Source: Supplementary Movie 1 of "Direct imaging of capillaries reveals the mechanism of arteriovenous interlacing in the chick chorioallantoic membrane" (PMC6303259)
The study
The authors image blood vessels, down to capillaries, in the chorioallantoic membrane (CAM, a thin extraembryonic membrane) of living chicken embryos grown shell-less in plastic cups, to study how arteries and veins become arranged relative to each other.

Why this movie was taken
It is a long time-lapse of normal CAM development, with no treatment stated, between day 10 and day 13 (60 h). No dye or fluorescence is used. Each frame is computed from a short video: sharp images are aligned and combined, so that places where red blood cells passed appear bright. Green is a display colour only. The text does not say whether these frames are the "minima" (vessel lumen) or "average" (flow) version. Single panel, magnification 2X; no scale bar, clock or vessel labels are visible in the first and last frames. The file has 30 frames, about 2 h apart if evenly spaced, but the spacing is not confirmed and there may be gaps.

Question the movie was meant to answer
How do the capillaries and larger vessels of the CAM change in form and arrangement over this period, if at all?

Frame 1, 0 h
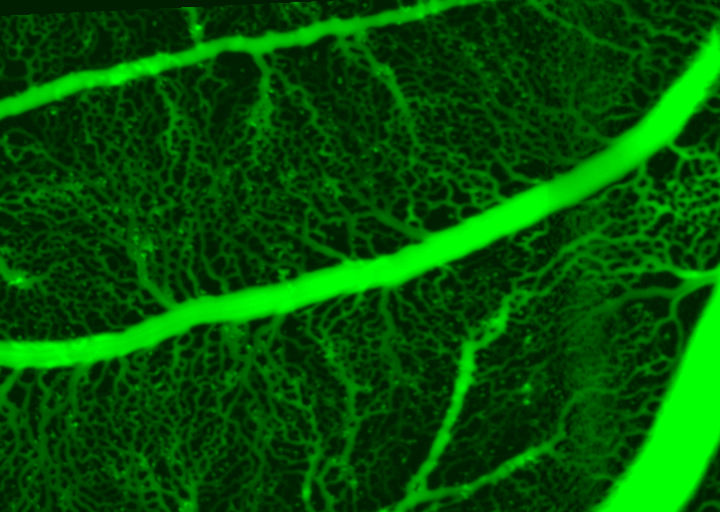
The chorioallantoic membrane is the embryo's breathing organ: arteries bring oxygen-poor blood from the embryo, a flat capillary plexus at the chorionic epithelium exchanges gas, and veins return oxygenated blood. Passing red cells supply the contrast, so the network seen here is the perfused one; an empty or stalled capillary could be missed.

At day 10 this circulation is already hierarchical. Large conducting vessels give off short side branches that split into a nearly continuous capillary mesh around small avascular tissue islands. No vessel is labelled here, but in a labelled day 8 recording from the same study arterial branches look brighter and rough-edged, with red cells moving toward their tips, while venous branches look fainter and smoother and drain toward their trunk. By that likeness the upper vessel, with rough bright side branches, is probably an artery, and the middle vessel, with faint smooth ones, a vein. Beside the widest vessel, where channels and islands are largest, a small rough tree points its tip toward that vessel's smooth side branch, and enlarged, winding capillaries bridge the gap, perhaps as preferred routes from artery to vein. The abrupt brightness step across the middle vessel is probably from image assembly, not a change in flow.

In other work on this membrane, favoured capillary paths enlarge by coalescing around shrinking tissue islands while less perfused segments regress (PMC8669669); pillars can also split vessels. Whether opposing trees fuse or stay separated by capillaries is still open.

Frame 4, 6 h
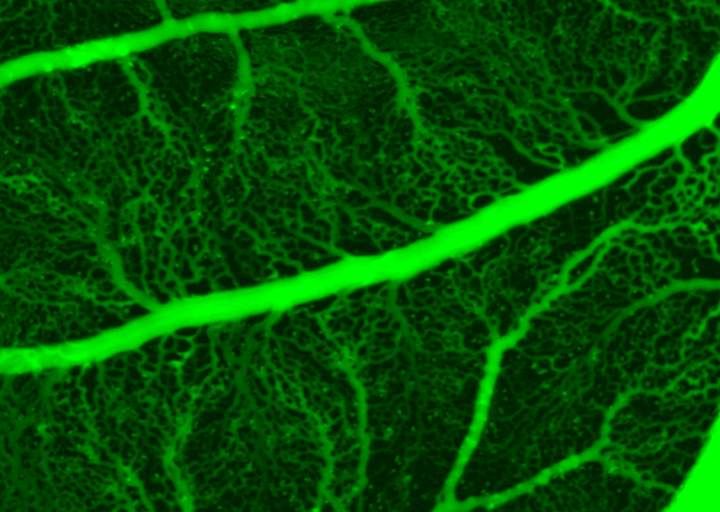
The plexus is being remodelled into larger vessels: the small rough tree beside the widest vessel, probably arterial, lengthens by recruiting capillaries already carrying blood ahead of it. Its tip first opened into a braid of winding capillaries. Over the 6 h these become fewer, straighter and wider, and the trunk extends past its old end, enclosing one elongated tissue island. The near part consolidates first, as expected if extra flow raises shear and widens favoured channels; parallel capillaries probably merge or drop out, though single fusions are not resolved. The tree's second limb also gains a forked tip, and the upper vessel's side branches become more continuous.

The facing side branch, probably venous, grows the opposite way, extending as a smooth, fainter vessel alongside the tree rather than visibly into it. The enlarged capillaries that linked them give way to finer mesh and a wide avascular gap, so the bridge I called a preferred route was partly absorbed and partly lost. The side branch's base drifts out of view, so a connection there cannot be excluded. Branch points on the middle vessel move roughly 10 to 15% farther apart in 6 h, so the membrane is probably growing beneath this remodelling.

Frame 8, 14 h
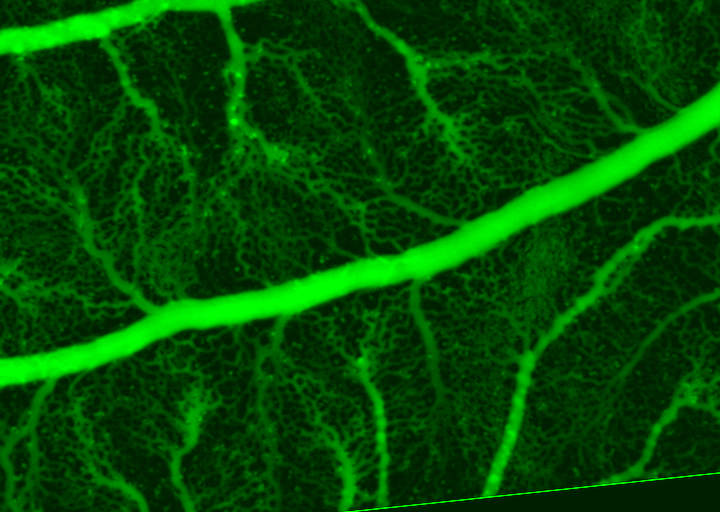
Two sets of branches are now growing past one another and interlacing rather than joining. The upper vessel's side branches lengthen toward the middle vessel, and over the later hours one grows a forked tip and its neighbour a lateral arm, each ending in a brush of capillaries. On its other side, the middle vessel sends out a smooth, fainter branch that lengthens and becomes better defined between rougher, brighter trees growing the opposite way. Fine mesh still separates the two kinds. They are probably arterial and venous, with their signal differing through depth or flow, but direction is not shown.

The elongated island in the extended trunk narrows slowly to a slit as one of its two channels becomes dominant, supporting gradual selection of a main route. Beside the middle vessel, many coarse loops give way to finer mesh. Pillar splitting could do this, as could narrowing of poorly fed capillaries; neither is resolved. The hazy band that comes and goes is probably image assembly, not new perfusion.

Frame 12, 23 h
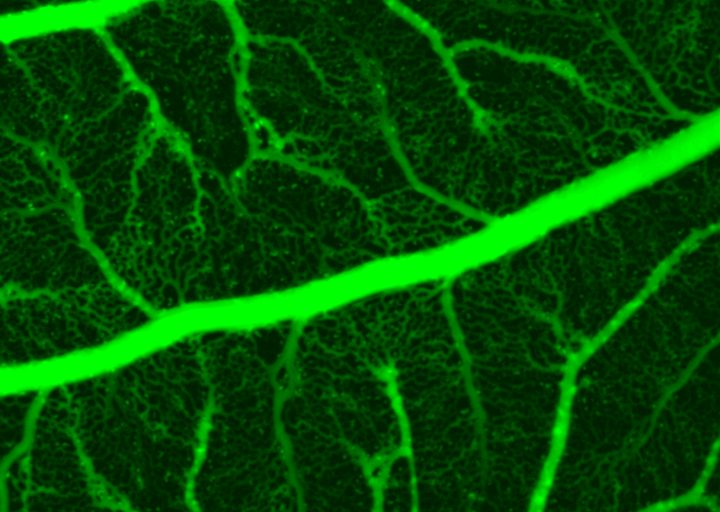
The interlaced trees are consolidating: capillary brushes at their tips become defined branches, while fine mesh still separates most of the opposing sets. The upper vessel's side branches make the clearest gains. One turns its lateral arm from a row of parallel capillaries into a single long vessel within about 7 h. Beyond its end, an enlarged capillary path runs almost to the base of a smooth branch, the nearest thing yet to an arteriovenous shortcut. Another extends a limb toward the middle vessel, ending in capillaries with no wide junction. The middle vessel's smooth branches lengthen between them, consistent with arteriovenous alternation.

The extended trunk loses its slit-like island by 19 h, completing the selection of one route, by merging or by loss of the weaker channel. At its bend, a capillary brush seen at 17 h organises into a small forked branch, so established trunks also recruit mesh. Two neighbouring rough trees beyond the middle vessel appear linked by a wide channel at 23 h, perhaps a same-type connection, though overlap is possible. A much thinner path also begins to join the central upper tree's descending limb to its neighbour.

Flow-driven widening of favoured capillaries probably underlies this. Small islands persist in the upper trees' trunks and forks, either unmerged channels or pillars; the frames cannot distinguish these.

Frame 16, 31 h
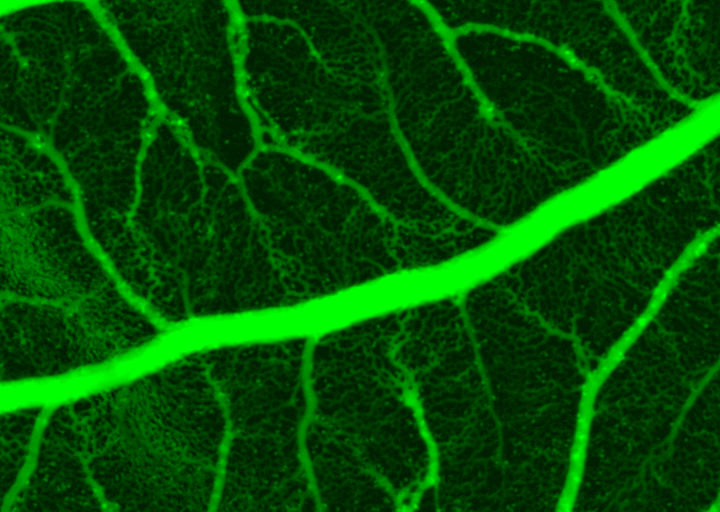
The system is pruning as well as building, and perfusion can also fail locally without loss of the vessel. At 25 h the capillary bed between the central upper tree's lateral arm and the nearest smooth branch almost loses its signal, together with part of the arm, while mesh on the smooth branch's other side is unchanged. The bed has largely refilled by 27 h. Red cells probably stalled there briefly, though a local imaging failure is possible.

The middle vessel's central smooth branch began with two parallel channels near its base. One thins steadily from 25 h, and by 31 h a single trunk remains with at most a twig beside it, which favours loss of the weaker channel over fusion. The next smooth branch holds its width until 29 h, then narrows by about a quarter at 31 h. So sudden a change suggests altered tone, flow or cross-section as readily as regression.

The rough tree between them now curves smoothly into its neighbour through the wide link, while its other stem shrinks; this strengthens the case for a real same-type connection. Ahead of its tip, capillaries enlarge into a winding path toward the middle vessel, and the forked tree to its side extends a thin arm that way. Across the middle vessel, a coarse braid at one fork resolves into cleaner limbs, and the thin link to the neighbouring upper tree widens. The near-direct path beyond the far rough arm dissolves into mesh, so opposing tips still end in capillaries.

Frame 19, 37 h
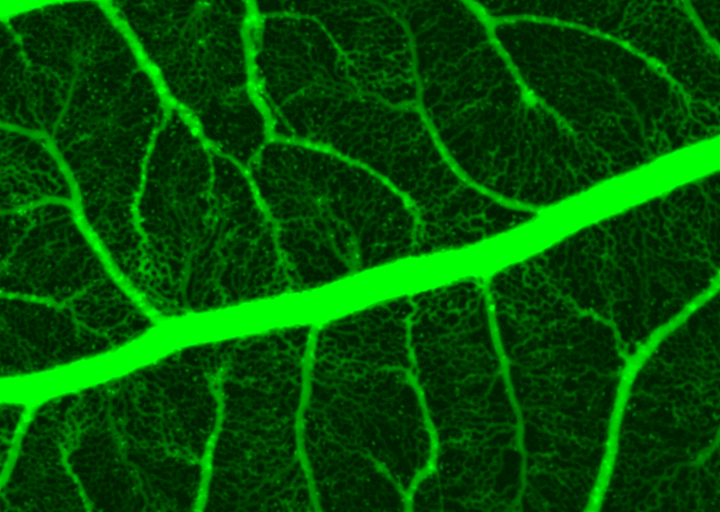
The network is reassigning branches between trees as well as extending them. Between the upper and middle vessels, the descending rough limb that began on the central upper tree had links to two trees at 31 h. Its link to the central tree then thins toward a fine double strand while the path to the neighbour strengthens and straightens. By 37 h the two links are about equally strong, and the limb runs smoothly into its new parent. Flow has probably shifted between same-type parents, with shear reinforcing the favoured path.

Beyond the middle vessel, the smooth branch that narrowed widens again from 33 h, reads farther along its length and becomes brighter than before, so its thinning was reversible. The rough tree beside it turns its winding tip into one slender trunk reaching the middle vessel's edge; a junction or crossing cannot be distinguished.

The far upper tree's lateral arm also changes form: it narrows by about a quarter, loses its ragged outline and keeps its brightness, leaving bright dots along it. The authors report that vessels here look narrower as they detach from the surface capillary sheet (delamination) and that side twigs become vertical chimneys; this arm fits, but depth is not shown.

New smooth side branches also emerge from the mesh by 35 to 37 h: one joins an existing smooth branch, and a brush of capillaries converges on the middle vessel between rough tips, extending the interlacing.

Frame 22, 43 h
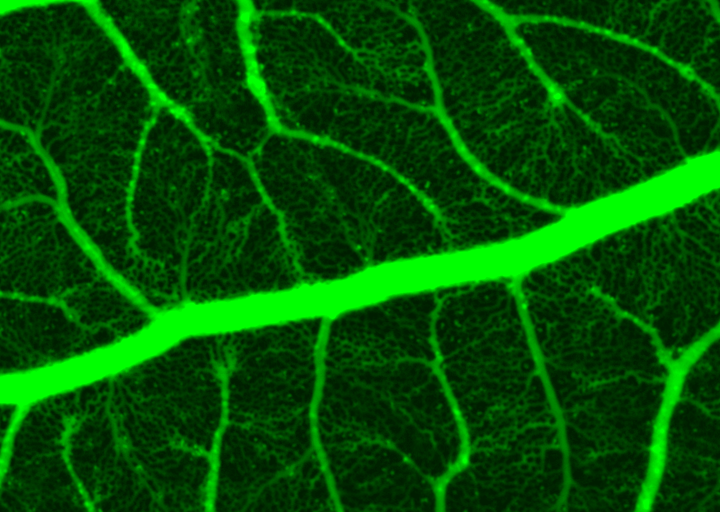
The network is filling in the alternation: both kinds of tree turn capillary mesh into new branches between existing ones. Beyond the middle vessel, the large rough tree's winding arm becomes a straighter, more even branch, its base thickening most by 43 h. Its tip still ends in fine mesh short of the middle vessel. Between two rough limbs across that vessel, a faint smooth twig becomes a continuous arc reaching it, and two other capillary brushes on the vessel gain clearer stems. Flow probably selects these channels as earlier.

Selection also rejects candidates. The brush converging on the middle vessel between rough tips, which I called an emerging branch at 37 h, mostly dwindles to thin strands. The rough tip on one side of it loses much of the capillary braid that had reached toward the middle vessel and ends as a compact stub, so a probable artery is pulling back from a probable vein. A parallel channel beside an upper trunk fades by 43 h, through pruning or fusion.

One near-continuous path between a rough twig and a smooth side arm breaks up into mesh while the arm itself sharpens, consistent with opposing types staying separated by capillaries. The descending limb's link to the central tree persists although it is now the fainter of the two, so a weakened route has not meant removal.

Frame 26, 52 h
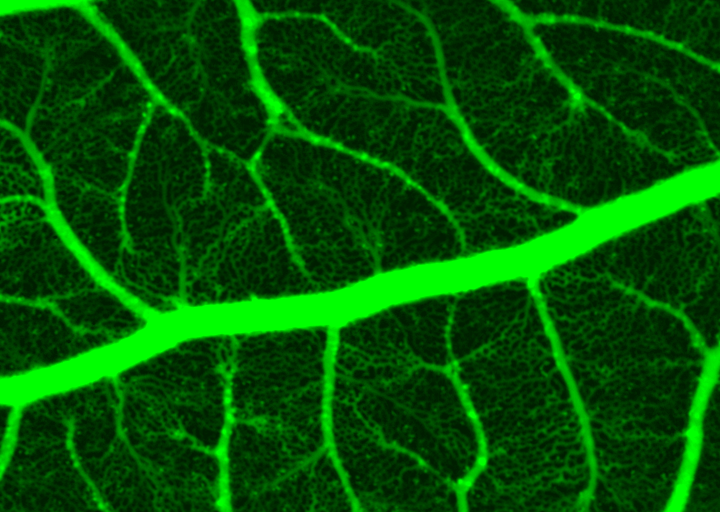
Flow is being redistributed between same-type trees while interlacing continues. The descending rough limb now draws more on the central upper tree, where it began: that link, the weakened one I said persisted, strengthens gradually and is the brighter of the two by 50 to 52 h, as the other link becomes beaded and uneven and its parent's trunk thins. Keeping a weak connection thus left an alternative route that changing pressure and shear could probably reopen.

New smooth branches also consolidate. One capillary brush on the middle vessel becomes a distinct stem with a fork. The brush between rough tips regains a short stem from 48 h, so my reading of it as a rejected candidate was premature; as it grows, the withdrawn rough tip beside it is pared to a slender, beaded stub. The narrowed-then-recovered smooth branch is sturdier by 52 h.

At the far upper tree, one strand of a tip brush becomes the main limb, lengthening toward the middle vessel. Elsewhere a rough twig and the smooth stem facing it, nearly continuous at 43 h, end in separate stretches of mesh, again consistent with arteriovenous separation by capillaries.

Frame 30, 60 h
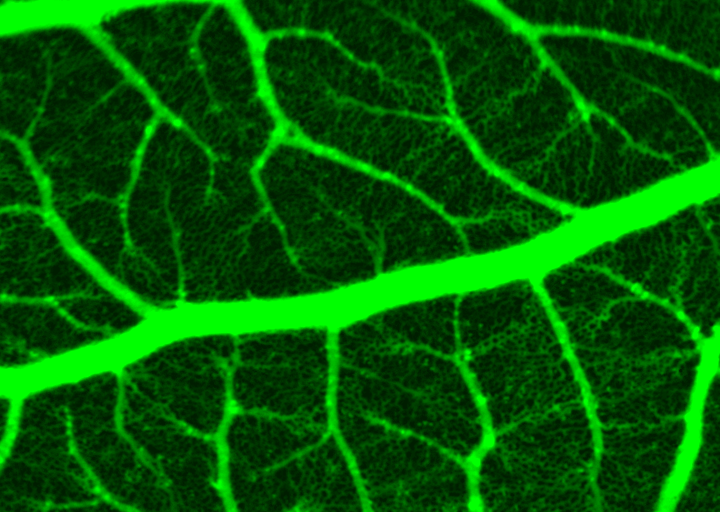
The branch reassignment is now complete: the descending rough limb loses its link to the neighbouring tree between 52 and 54 h and again connects only through the central upper tree on which it began. The old link breaks up into mesh, while the abandoned parent keeps its own terminal twig. Slow rebalancing thus ended in quick disconnection, probably because flow and shear in the losing link fell too low to sustain it.

Elsewhere, capillaries are still being recruited into small side branches. The large rough tree's arm reaches almost to the middle vessel, and its side twig, intermittent since 54 h, is distinct by 60 h. Another rough trunk sends a thin lateral toward the smooth branch, and a twig beneath the upper vessel sharpens at 58 to 60 h.

Over 60 h, the main trunks persisted while finer branches formed, switched parents or disappeared. The middle vessel widened by about a quarter and its branch points moved 1.6 to 1.8 times farther apart without the mesh becoming coarser, so new capillary loops must have formed as the membrane grew. Interlacing probably emerged through capillary selection, with mesh still separating most opposing tips, although artery and vein identity remains inferred.

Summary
The chorioallantoic membrane exchanges gas through a capillary plexus between arterial and venous trees, and passing red cells reveal its perfused paths. At 0 h large trunks already carry flow, but most side branches are short and dissolve into coarse mesh. By 6 to 14 h trees lengthen by enlarging capillaries ahead of their tips, and smooth, probably venous branches of the middle vessel interdigitate with rough, probably arterial trees. Between 14 and 31 h parallel channels resolve into single trunks, through merging or loss; one capillary bed briefly loses its signal at 25 h and refills, and one smooth branch narrows abruptly at 31 h.

That branch recovers from 33 h, while a rough lateral arm narrows and smooths by 37 h. By 43 h new branches fill gaps in the alternation, and one rough tip withdraws from the middle vessel. One descending rough limb shifts toward a neighbouring tree by 37 to 43 h, draws back toward its original central tree by 52 h, and loses the neighbour's link by 54 h. At 60 h the trunks persist, the middle vessel is about a quarter wider, and fine mesh still separates most opposing tips. Shear probably reinforces favoured channels, but flow was not measured.

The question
The movie answers the question for form and only partly for cause. Capillary paths become branches, branches lengthen and straighten, and connections are lost or moved while the main trunks stay. Comparing 0, 14 and 31 h shows recruitment and consolidation; 31, 43 and 60 h show interlacing and branch reassignment. Near-direct paths between rough and smooth vessels twice break up into mesh, as expected if arteries and veins stay separated by capillaries, although some tips reach the middle vessel's edge and may join or cross it. Vessel identity rests on likeness to a labelled recording from the same study; flow direction and shear are not shown here, so the cause remains inferred. Frames about 2 h apart also leave capillary fusion, pillar splitting and pruning largely unresolved.

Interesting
First, the descending limb gained a second parent, then returned to its first through a link that had weakened and recovered, while the competitor disconnected within about 2 h. Weak links may be reserve routes with a flow threshold for survival. I am confident of the rearrangement, but not of the threshold. Tracking red cell velocity, or occluding one parent by laser, would test it.

Second, narrowing was not a sign of regression. A smooth branch lost about a quarter of its apparent width between 29 and 31 h, then became sturdy by 60 h, and a rough arm narrowed similarly from 31 to 37 h without dimming. The authors report that vessels look narrower when they detach from the surface sheet; altered tone or flow could also do it. I am fairly sure of both changes, less sure of the reason. Depth imaging, plasma dye and vasodilators could separate these explanations.

Third, the membrane stretched 1.6 to 1.8 times along the middle vessel, roughly doubling in area, yet the mesh did not become coarser, so the same tissue must have gained about twice as many capillary loops or more. In other work the membrane grows fastest from day 8 to 13 (PMC4821564). I am confident of the gain, but only moderately that the mesh became finer, since that depends on sharpness. Confocal imaging of pillars and proliferation labelling would show whether splitting or sprouting supplies the loops.

